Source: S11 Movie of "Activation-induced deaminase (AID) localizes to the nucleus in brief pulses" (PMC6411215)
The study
AID is a DNA-mutating enzyme that must act in the nucleus, although earlier work on cell populations found it mostly in the cytoplasm. The authors film human cells expressing fluorescent-tagged AID, wild type or mutant, to follow where it is over time in individual cells.

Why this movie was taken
It compares two forms of AID in the same cells. HT1080 human fibrosarcoma cells express wild-type AID-GFP (green) and AID-F193A-mCherry (red), whose mutated nuclear export signal prevents export by the CRM1 pathway; earlier work found this mutant in the nucleus. The authors used the GFP signal to define the cell perimeter and the mCherry signal to define the nuclear boundary. No drug treatment is stated. The culture is asynchronous, so cells may divide. Single merged two-colour panel, DeltaVision microscope, 37°C, 5% CO2, one frame every 10 min for 24 h. No clock is printed. Scale bar 90 µm.

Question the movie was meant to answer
How do the nuclear and cytoplasmic signals of the two AID forms behave over time in individual cells, and is there any relation between them?

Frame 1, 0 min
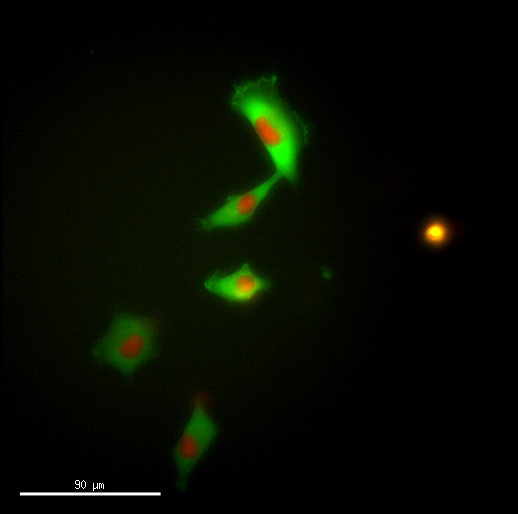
AID-GFP and AID-F193A-mCherry share the same import route but differ in export, so each HT1080 cell carries its own comparison. From other work, AID enters the nucleus through an N-terminal import signal, is pulled back out by CRM1 binding its C-terminal export signal, is partly held in the cytoplasm, and is degraded faster in the nucleus. Wild-type AID therefore probably shuttles continuously, and its cytoplasmic look is a balance of fluxes that limits access to the genome. F193A breaks the export step. The movie asks whether either balance shifts with time, and whether the two forms shift together.

At the start, the five spread cells are in interphase, each with one intact oval nucleus. F193A fills the nuclei while wild-type AID fills the cytoplasm out to the ruffling edges, the expected steady state with CRM1 export working. Wild-type levels differ several-fold between cells, highest in the large upper one, probably reflecting expression and cell thickness. The most compact spread cell has a more mixed nucleus and a mixed-signal patch beside it; this could be some wild-type AID inside, or cytoplasm above and below the nucleus in this widefield view. The small, round, intensely double-positive body far from the others is probably a rounded mitotic or dying cell; one frame cannot decide.

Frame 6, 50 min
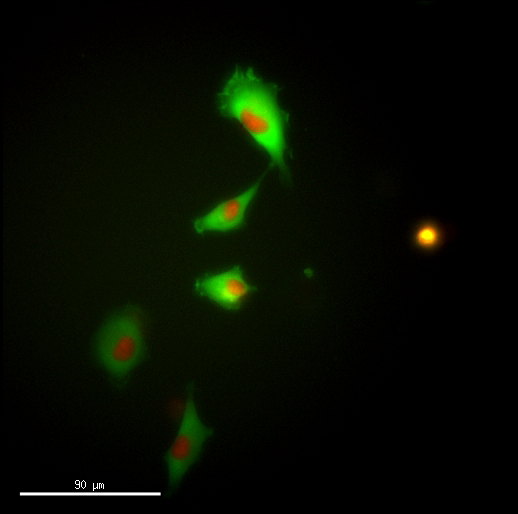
Both AID forms hold their compartments while the cells crawl and change shape, so over 50 minutes the transport balance looks steady. F193A stays in the nucleus and wild-type AID in the cytoplasm of all five spread cells, with no lasting shift in either beyond small frame-to-frame variation. Shuttling could still be fast underneath, since steady images show only that entry is matched by export, retention and turnover.

The motility is independent of this balance as far as one can see. The large upper cell keeps remodelling its ruffled edge, probably by actin polymerisation, and its nucleus advances toward that edge. Its neighbour shifts the other way, so its tail, still reaching the large cell, stretches into a thin strand. The compact cell repeatedly extends and retracts protrusions while its mixed-signal patch persists.

The bright round body has neither divided nor respread, which makes a dying or dead cell more likely than mitosis, though a prolonged mitotic arrest remains possible.

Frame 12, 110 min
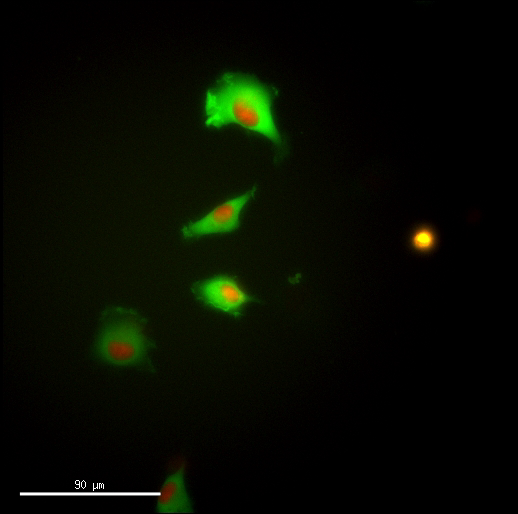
Wild-type AID and F193A keep their opposite compartments for another hour, so nuclear entry and export still look balanced while the cells reorganise their shape. Small differences in how mixed the nuclei look vary between frames, and also with cell thickness in widefield, so they are not evidence of AID import.

The visible change is in migration. The thin strand linking the large upper cell to its neighbour fades and is gone by about 80 minutes; the neighbour's tail then ends in a short tip, so its adhesion probably let go and the tail recoiled. The large cell shifts its strongest ruffling from its top to one flank, where thick folds build up by 100–110 minutes, and its opposite end narrows into a trailing tail. Local actin assembly is probably setting a new front. The dim, broad cell extends a thin ruffled sheet while its nucleus lies toward the opposite side, and the lowest cell crawls partly out of view.

The round body remains unchanged, further favouring death over normal mitosis.

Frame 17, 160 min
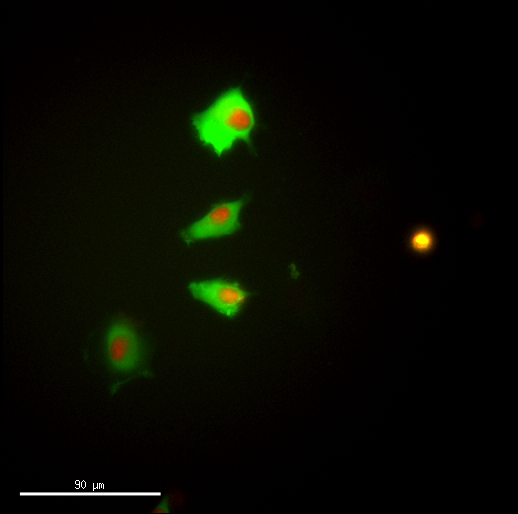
Compartment sorting survives a strong cell shape change, which suggests that wild-type AID export and retention keep pace. In the large upper cell, the trailing tail pulls in between 120 and 130 minutes, leaving only fine retraction fibres, and the body shortens toward the ruffling flank. Its nucleus turns and ends near the rear edge, so that flank now looks like the front, as the earlier folds suggested. Actomyosin contraction probably drives the retraction.

This cell's cytoplasmic AID-GFP brightens as it compacts, most in the front lobe by 160 minutes. A thicker cell puts more AID in the light path, so this need not mean more protein. Its nucleus looks more mixed at 140 minutes but F193A-dominated again by 160, so no lasting import is shown.

The dim cell withdraws its old sheet and extends on other sides, its nucleus reorienting too, while the lowest cell nearly leaves view. The two middle cells and the round body change little.

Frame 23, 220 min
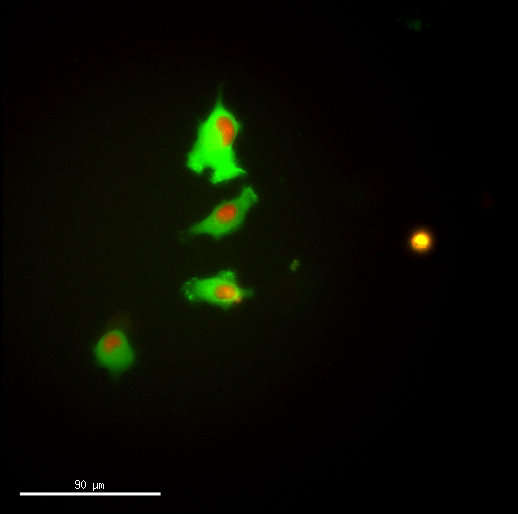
Nuclear F193A and cytoplasmic wild-type AID stay sorted while the cells repolarise, so export and retention still seem to offset entry.

The large upper cell first broadens, ruffling along one flank until 190 minutes, then from 200 minutes stretches along a new axis. By 220 it has a split, ruffled front pointing at its neighbour and a thin tail opposite. AID-GFP is brightest in this front, probably reflecting thick folds. The nucleus elongates and indents on its cytoplasmic side but keeps F193A inside, so its envelope is probably intact. Cytoskeletal forces or a crowded perinuclear region could bend it.

The neighbour's former tail now ends in a ruffling tip, so that end probably has become protrusive. The dim cell withdraws its sheets between 210 and 220 minutes and looks brighter as it compacts. This may be contraction or early mitotic rounding; its F193A is still nuclear, so mitosis is not shown. The lowest cell has left view.

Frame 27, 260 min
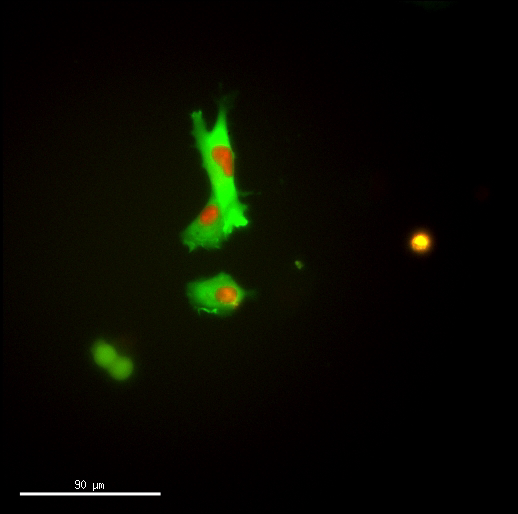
The dim cell divides, and loss of its nuclear boundary lets the two AID forms mix. By 230 minutes it is a sphere with no distinct F193A nucleus and both signals spread throughout, so its envelope probably broke down after 220 minutes. That favours early mitotic rounding over simple contraction in the previous note. F193A's dimming is expected when a nuclear pool dilutes into the whole cell and need not mean degradation. The cell stays round through 250 minutes, then cleaves into two touching daughters by 260. Neither daughter shows a sorted nucleus yet; envelope re-formation and renewed import and export should restore it.

The interphase cells stay sorted. The large cell meets its neighbour by 230 minutes and pushes its bright front along or over it. The neighbour's far end broadens into a ruffled front by 250–260 minutes, perhaps repolarising away from contact. Their AID-GFP levels remain distinct, arguing against fusion.

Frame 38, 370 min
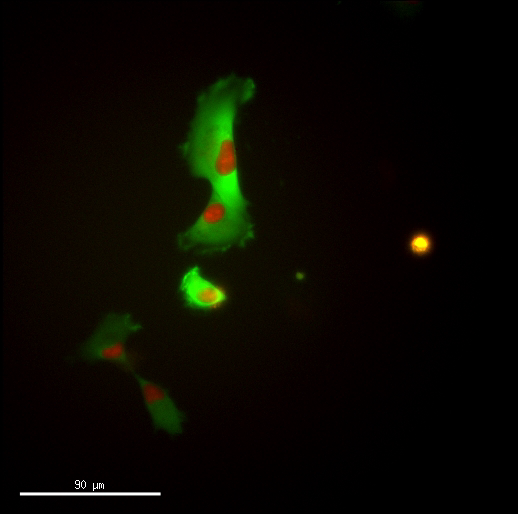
The daughters rebuild their nuclei and sort the two AID forms in sequence, F193A first and wild-type AID later, which fits re-formed envelopes and renewed transport. At 280 minutes their round nuclei are visible but still mixed. F193A stands out in one by 290 and in both by 300, while wild-type AID in the nuclei still roughly equals the nearby cytoplasm at 300. It falls to about half of it by 330-340, some 70 minutes after cleavage, one daughter running about 10 minutes ahead. F193A probably re-accumulates by import without effective export, while CRM1 clears wild-type AID more slowly. Falling cell thickness also removes overlying GFP signal, so this is not a pure export rate. The daughters spread and crawl apart, still joined by a thin strand at 370 minutes, perhaps an unfinished abscission bridge.

The large cell withdraws its forked end and, from 350 minutes, spreads a broad ruffled sheet along one flank, where AID-GFP dims as the cell thins. Its nucleus loses its indentation. Its border with the neighbour becomes hard to trace, weakening the earlier argument against fusion; overlap remains likely.

The compact cell shrinks and brightens between 350 and 370 minutes. F193A remains nuclear and one edge still ruffles, so contraction or early rounding is possible.

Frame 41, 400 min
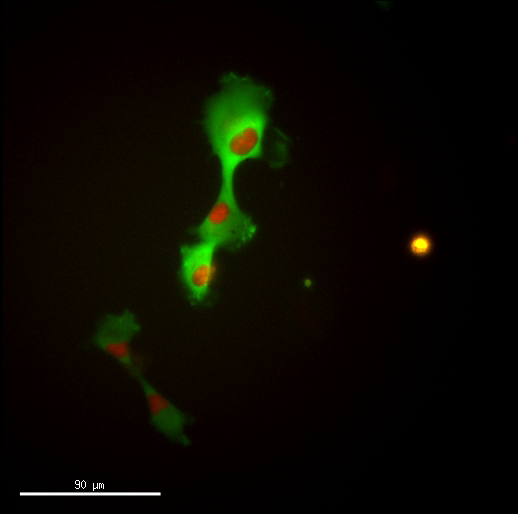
The compact cell was contracting, not entering mitosis: it respreads with F193A still in one nucleus, so the early-rounding reading can be dropped. By 380 minutes it sends a thin sheet toward the middle cell, and by 390 to 400 minutes the two touch or overlap. Its AID-GFP dims and its nucleus looks less mixed as it flattens, which fits less overlying cytoplasm better than a burst of export.

The middle cell loses its broad ruffled edge on the side facing this newcomer but keeps ruffling on its free flank, probably contact inhibition of locomotion. The large cell moves away from the middle cell, so their junction thins to a narrow neck; this favours adhering, overlapping cells over fusion, though no clear gap has opened. Its nucleus turns and rounds up, and a thin new ruffled sheet appears beside it by 400 minutes, probably fresh actin-driven protrusion.

The daughters stay sorted and tethered, so abscission may still be incomplete. Across these shape changes, neither AID form changes compartment.

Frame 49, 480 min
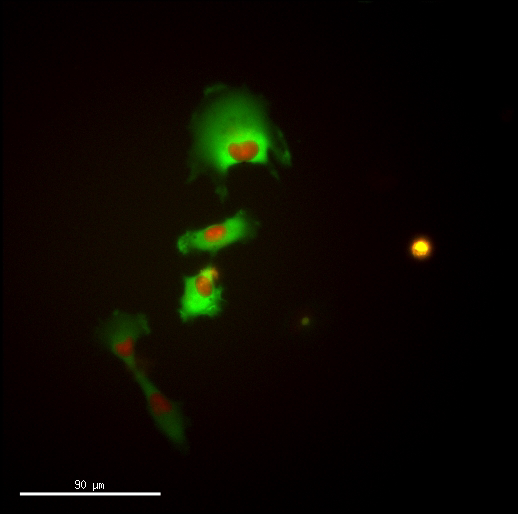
The three-cell chain breaks into separate cells, which settles the fusion question: each leaves with one F193A-filled nucleus, so they were adhering or overlapping. The middle and compact cells draw out a short link by 430 minutes and part by about 450, while the compact cell ruffles on its far side. The neck to the large cell thins more slowly and is gone by 480, leaving a short remnant on the large cell. Opposed traction probably pulled the adhesions apart. The freed middle cell lies crosswise, ruffled at its ends.

The large cell fans out with its nucleus against a concave rear edge, a polarised migratory shape. That nucleus indents again on its cytoplasmic side, perhaps pressed by the centrosome and Golgi region, yet still holds F193A. Brighter AID-GFP around it probably reflects thicker cytoplasm.

The daughters remain tethered, consistent with delayed abscission. AID sorting persists in every spread cell, so neither contact nor separation visibly shifts its balance.

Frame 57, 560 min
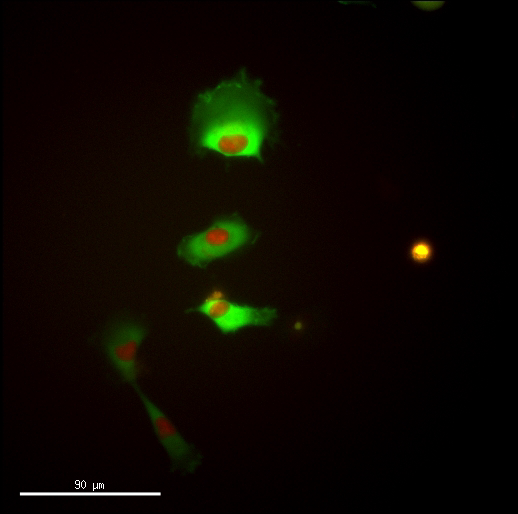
Wild-type AID and F193A stay oppositely sorted while the separated cells reshape, so the transport balance again looks independent of migration.

The compact cell pulls in by 510 minutes, then from 520 builds a new front that becomes a long ruffled protrusion by 560, with its nucleus left near a thin tail. Its mixed-signal patch now lies largely outside the cell's main body but travels with it. This weakens the idea of a perinuclear AID pool; an attached fragment or surface bleb is more likely. The middle cell broadens into an oval, and its AID-GFP dims as it probably flattens. The large cell keeps its ruffled front and rear nucleus, whose indentation relaxes by 560.

The lower daughter crawls away, drawing the link into a finer strand that has not visibly broken.

At the field edge, an entering cell shows F193A concentrated at 530 minutes but a round, mixed outline by 550 to 560, possibly mitotic rounding with envelope breakdown, though too little is visible to be sure.

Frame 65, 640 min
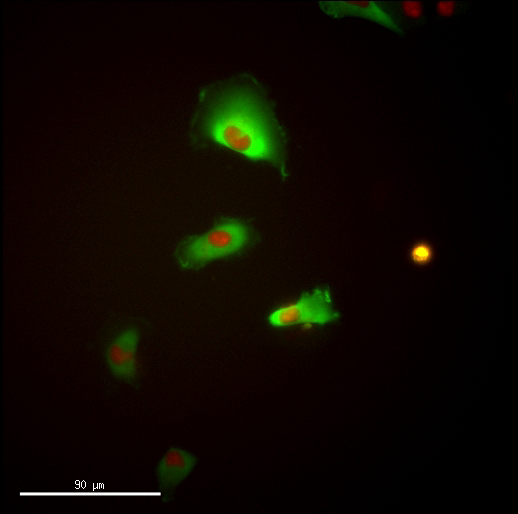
The cell entering at the field edge has divided, supporting the earlier mitotic reading: its round, mixed outline persists to 570 minutes, two bodies appear by 580, small F193A-rich centres mark both by 590, and each holds a distinct F193A nucleus by 600. Recovery of sorting again follows division, probably through envelope re-formation and import of F193A without effective export. Another sorted cell crawls in beside them.

The earlier daughters finally separate as their strand thins and disappears by about 630 to 640 minutes. Migration may have pulled a weakened bridge apart, though abscission itself is not resolved.

The compact cell stretches until 610, then draws in its rear abruptly between 630 and 640, probably as adhesions release under actomyosin tension. Its mixed patch no longer trails separately and may overlie the shortened body, so the more mixed nucleus need not mean AID import.

The large cell's nucleus indents deeply, with a less F193A-rich groove across it at 630; a fold is likelier than envelope rupture because F193A stays inside.

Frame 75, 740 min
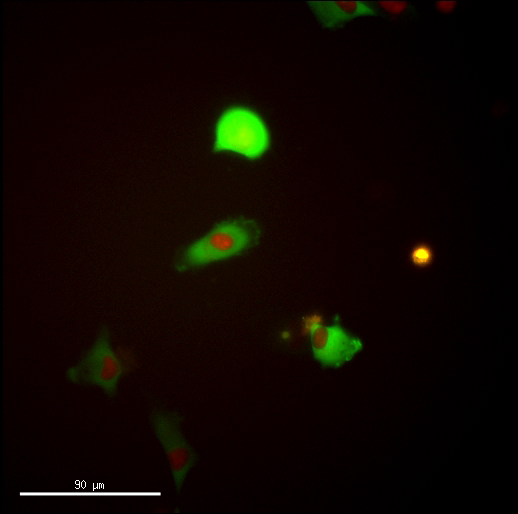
The large cell most likely enters mitosis. At 720 minutes it is still spread, with F193A in a smooth, sharply bounded nucleus whose indentation relaxed by about 690 minutes, supporting the fold reading. By 740 minutes it has pulled in its ruffled sheet and rounded up, except for one still-angular, probably adherent edge. F193A no longer marks a nucleus, and only a diffuse mixed centre remains. Envelope breakdown would explain this, since the two AID forms could then mix without any change in CRM1 export. However, thick, bright cytoplasmic AID-GFP could hide a nucleus, and dying cells also round up, so division or respreading must decide.

The compact cell turns and crawls away from its mixed-signal material, which becomes a granular clump at its rear plus a separate speck. Its nucleus then looks more purely F193A, so shed fragments or attached debris, rather than imported AID, probably caused much of the mixing.

The middle cell and separated daughters stay sorted.

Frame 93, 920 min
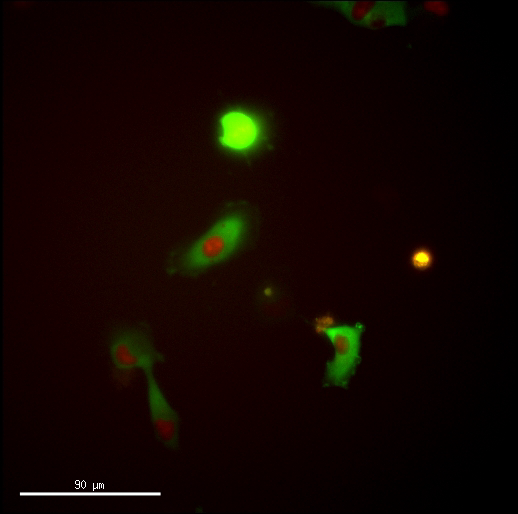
The large cell is still round three hours after envelope breakdown was suspected, far longer than the dim cell's roughly 30-minute rounding. It completes a smooth sphere by 770 minutes with no F193A nucleus visible, and the two AID forms remain mixed. From 860 minutes it develops a notch on one side, with faint fibres and haze around it. This could be blebbing, a lopsided furrow or a first attempt to respread. No daughters form, so prolonged mitotic arrest or early death now looks likelier than normal mitosis, although its very bright, thick cytoplasm could still hide a nucleus.

The middle cell contracts by 800–830 minutes but respreads by 860 with F193A nuclear throughout, so rounding up alone does not mix the AID forms. The lower daughter crawls back to its sister, overlaps it by 830, then pulls away, leaving a stretched neck by 920; this is probably renewed adhesion rather than the old bridge. The compact cell elongates, then retracts one arm, still attached to the granular clump. Sorting persists in these spread cells.

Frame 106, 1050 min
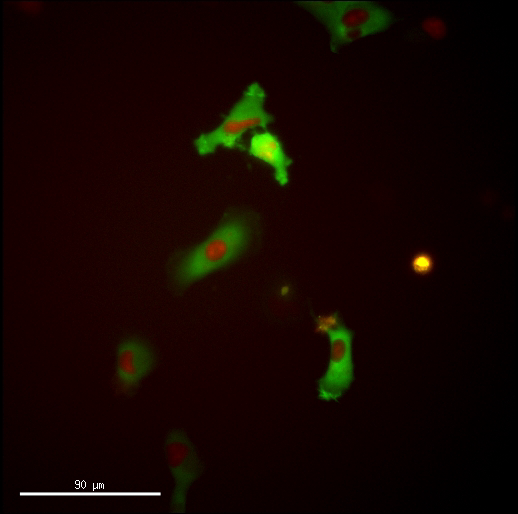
The large cell finally divides, so its prolonged rounding was delayed mitosis rather than death. By 960 minutes it breaks into two bright lobes and a third body first seen out of focus. The lobes bleb strongly at 980, and F193A concentrates in two places by 990 to 1000, one in each main lobe, so two nuclear regions form about 30 minutes after cleavage. The third body gains no distinct F193A nucleus and merges back by about 1020, so it is a large bleb or a third lobe whose cleavage failed. More than three hours in mitosis suggests that the spindle checkpoint was held on, perhaps by faulty chromosome attachment; chromosomes are unlabelled, so this is a guess.

By 1050 one daughter has spread, with F193A sharply confined to a long, bar-shaped nucleus and wild-type AID in the cytoplasm, where it is about 1.7 times as bright as over the nucleus. Its sister remains compact, with patchy F193A and a mixed centre, probably because thick, AID-GFP-rich cytoplasm overlies its nucleus, though slower import and export could contribute. In at least one daughter, then, even a long mitosis is followed by re-sorting.

The earlier daughters' neck parts by 960, and the lower one crawls away. The compact cell reverses toward its clump, then re-forms a ruffled front opposite it; sorting persists there and in the middle cell.

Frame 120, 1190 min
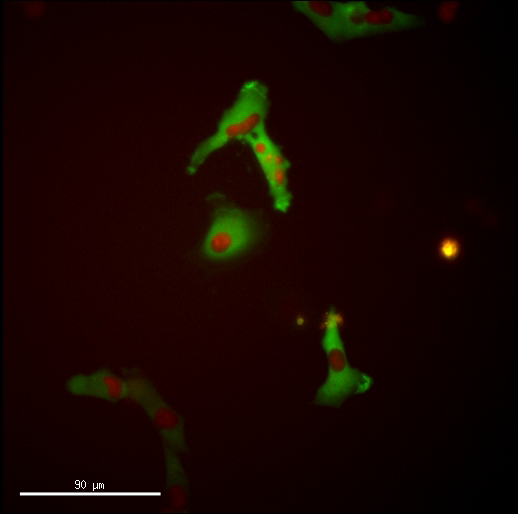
The two AID forms abruptly mix in the bar-nucleus daughter without any division. Between 1050 and 1060 minutes AID-GFP over its nucleus rises from about 0.6 to 1.3 times the nearby cytoplasm, while nuclear F193A drops by about a quarter and F193A in the outlying cytoplasm more than doubles. The cell stays spread and its sister stays in focus, so rounding, thickness or a focus shift do not explain it. Sorting is half recovered at 1070 and complete by 1080. Because wild-type AID enters as F193A leaves, a brief loss of the nuclear barrier fits best, probably an envelope rupture that reseals; ruptures lasting minutes to an hour are known in migrating cancer cells (PMC8750110). Wild-type import or export changing alone would not release F193A. An envelope marker would be needed to settle it.

The sister is multinucleate, or has a strongly lobed nucleus: as it flattens, its centre resolves from 1070-1100 minutes into separate F193A-rich bodies, at least four by 1190. Lagging chromosomes enclosed in their own envelopes would explain this. Apoptotic fragmentation seems less likely because the cell keeps spreading and ruffling. One round body excludes AID-GFP throughout from 1090. The body farthest from it excludes AID-GFP at 1090, loses that exclusion from 1100 and regains it by 1180-1190, so its barrier or transport probably fails for a time, although overlying cytoplasm can contribute.

The compact cell contracts to a thin tail at its clump by 1110-1120, re-extends by 1150 and starts a side ruffle by 1190, its nucleus sorted throughout. The earlier daughters meet again, forming a chain with another cell. The round body shifts abruptly without respreading, as a loose dead cell would.

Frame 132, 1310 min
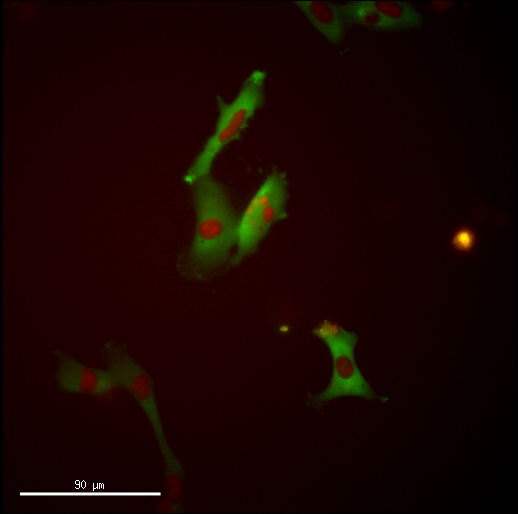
The multinucleate daughter's nuclear bodies lose and regain AID sorting separately while the cell stays alive and motile about six hours after cleavage. Its lower body admits AID-GFP from 1220 to 1250 minutes, excludes it at 1260, loses exclusion again at 1270 and clears by 1300. Meanwhile the round body at the tethered end stays clear of AID-GFP until 1280. Changes within 10 minutes, in one body and not its neighbour, are hard to explain by overlying cytoplasm alone and fit repeated leaks in weak envelopes.

At 1290 the round body disappears: F193A in the surrounding cytoplasm rises by about two thirds and spreads up the tail, AID-GFP brightens at that end, and the excess F193A falls again by 1320. That body most likely ruptured, its F193A then being taken up by bodies that were still intact or had resealed; the lower one is dark in AID-GFP from 1300. Sliding over another body could hide it, but would not raise cytoplasmic F193A. In other cells, micronuclei rupture far more often than main nuclei and usually irreversibly (PMC11445188).

The cell reaches the middle cell by 1230, stretches a thin tether back to its sister, and loses it between 1270 and 1290, so tension may have helped break the envelope. The sister narrows and its pinched nucleus smooths into a rod, still sorted. The middle cell flattens, dimming its AID-GFP. The compact cell tries several fronts, still held at its clump. In the lower chain a long process bridges one daughter and the next cell. All these nuclei keep F193A inside, so contact or stretching alone does not shift the balance.

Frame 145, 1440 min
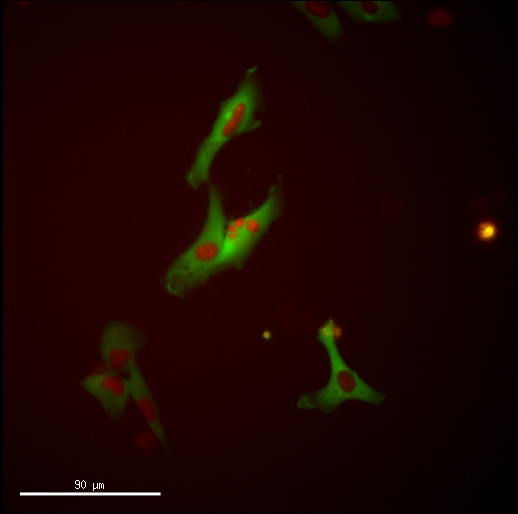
The two AID forms mix once more in the rod-nucleus daughter. Between 1360 and 1370 minutes AID-GFP over its nucleus rises from about 0.5 to 1.25 times the nearby cytoplasm, nuclear F193A falls by about a quarter and F193A appears in the cytoplasm. Recovery is slower than five hours earlier: the AID-GFP ratio is still about 0.9 at 1380-1390 and returns to 0.54 by 1400. The cell is spread and interphase, and its neighbours stay sharply sorted, so neither division nor focus is responsible. A second exchange in opposite directions in the same nucleus favours a recurrent weak point in its envelope. A transient change of transport affecting both forms is the alternative. For some tens of minutes wild-type AID can reach the genome outside mitosis.

The multinucleate daughter spreads against the middle cell, and by 1440 minutes its F193A bodies gather beside that contact, at least four of them rounded and distinct, now largely excluding AID-GFP. The brightest AID-GFP lies along the contact, probably where cytoplasm is thick or the cells overlap.

The compact cell thins its link to the clump by 1350, moves back over it by 1400, then re-extends, so its adhesion there holds.

The long process in the lower chain probably belongs to the cell at its far end: that nucleus moves up by 1380 as the process shortens, forming a three-cell cluster.

The movie ends with both balances restored. Most cells stayed sorted through interphase, but the daughters of the delayed mitosis exchanged the two forms briefly and together; faster or smaller exchanges would escape this sampling.

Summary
In HT1080 cells, both AID forms can probably enter the nucleus, but CRM1 returns wild-type AID to the cytoplasm while F193A stays behind. Cytoplasmic retention and nuclear degradation, known from other work, probably contribute. The resulting sorting, wild-type AID mainly cytoplasmic and F193A nuclear, held in most interphase cells while they ruffled, migrated, touched and separated.

Two kinds of event broke it. The first was division. A dim cell rounded by 230 min with both forms mixed, consistent with envelope breakdown, and cleaved by 260. Its daughters regained F193A nuclei by 290–300 and cleared wild-type AID by 330–340. A cell at the field edge divided between 550 and 600. The large cell rounded by 740, stayed mixed for more than three hours and divided around 960, leaving one daughter with a bar-shaped nucleus and one with several nuclear bodies.

The second was brief mixing in those daughters without division. In the bar-shaped nucleus, wild-type AID rushed in and part of F193A came out at 1060 and again at 1370, and sorting returned within about 20–30 min. In the multinucleate sister, single bodies lost and regained exclusion of wild-type AID (1100–1190, 1220–1300), and one disappeared at 1290 as cytoplasmic F193A rose.

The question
Mostly answered for this movie. Each form keeps its compartment most of the time (0, 220, 480 and 1440 min), which fits CRM1 export keeping wild-type AID out. The nuclear signals change in brief pulses, and the two forms are linked: at 1060 and 1370 AID-GFP over the nucleus rises from about 0.5–0.6 to 1.3 times the cytoplasm, while nuclear F193A falls by about a quarter in the same 10-min frame and appears in the cytoplasm. A companion movie of the same two constructs (S10) shows the same opposite, simultaneous change in other interphase cells.

Exchange in both directions fits a temporary loss of the nuclear barrier better than a change in wild-type import or export alone, but the movie has no envelope marker, and a transport change affecting both forms is possible. Two whole-nucleus events in one cell are too few for a frequency. The mixed look of nuclei at 140 and 350–370 min is weaker evidence: those cells were compact, and F193A stayed largely nuclear.

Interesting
1. *Brief mixing in interphase (1060–1080, 1370–1400).* Wild-type AID may reach DNA in short windows. The exchange is measured; envelope rupture is the likeliest cause, not a proven one. Film an inert NLS reporter and a rupture sensor such as BAF at one frame per minute, and test lamin levels and myosin inhibition.

2. *Long mitosis, then a multinucleate daughter with leaky bodies (740–1300).* Misattached chromosomes may have held the spindle checkpoint on, then lagged and formed separate nuclei with weak envelopes. The abnormal outcome is fairly sure, the cause a guess; AID-induced damage is only one possibility. Film H2B, kinetochore and envelope markers, stain γH2AX, and compare catalytically dead AID.

3. *F193A returns before wild-type AID leaves (280–340).* After cleavage, wild-type AID stays at about cytoplasmic level in the new nuclei until roughly 300–310 although F193A already accumulates. Import may restart before export catches up, but cell thickness contributes. Use confocal imaging with envelope and import reporters, and test CRM1 inhibition at mitotic exit.

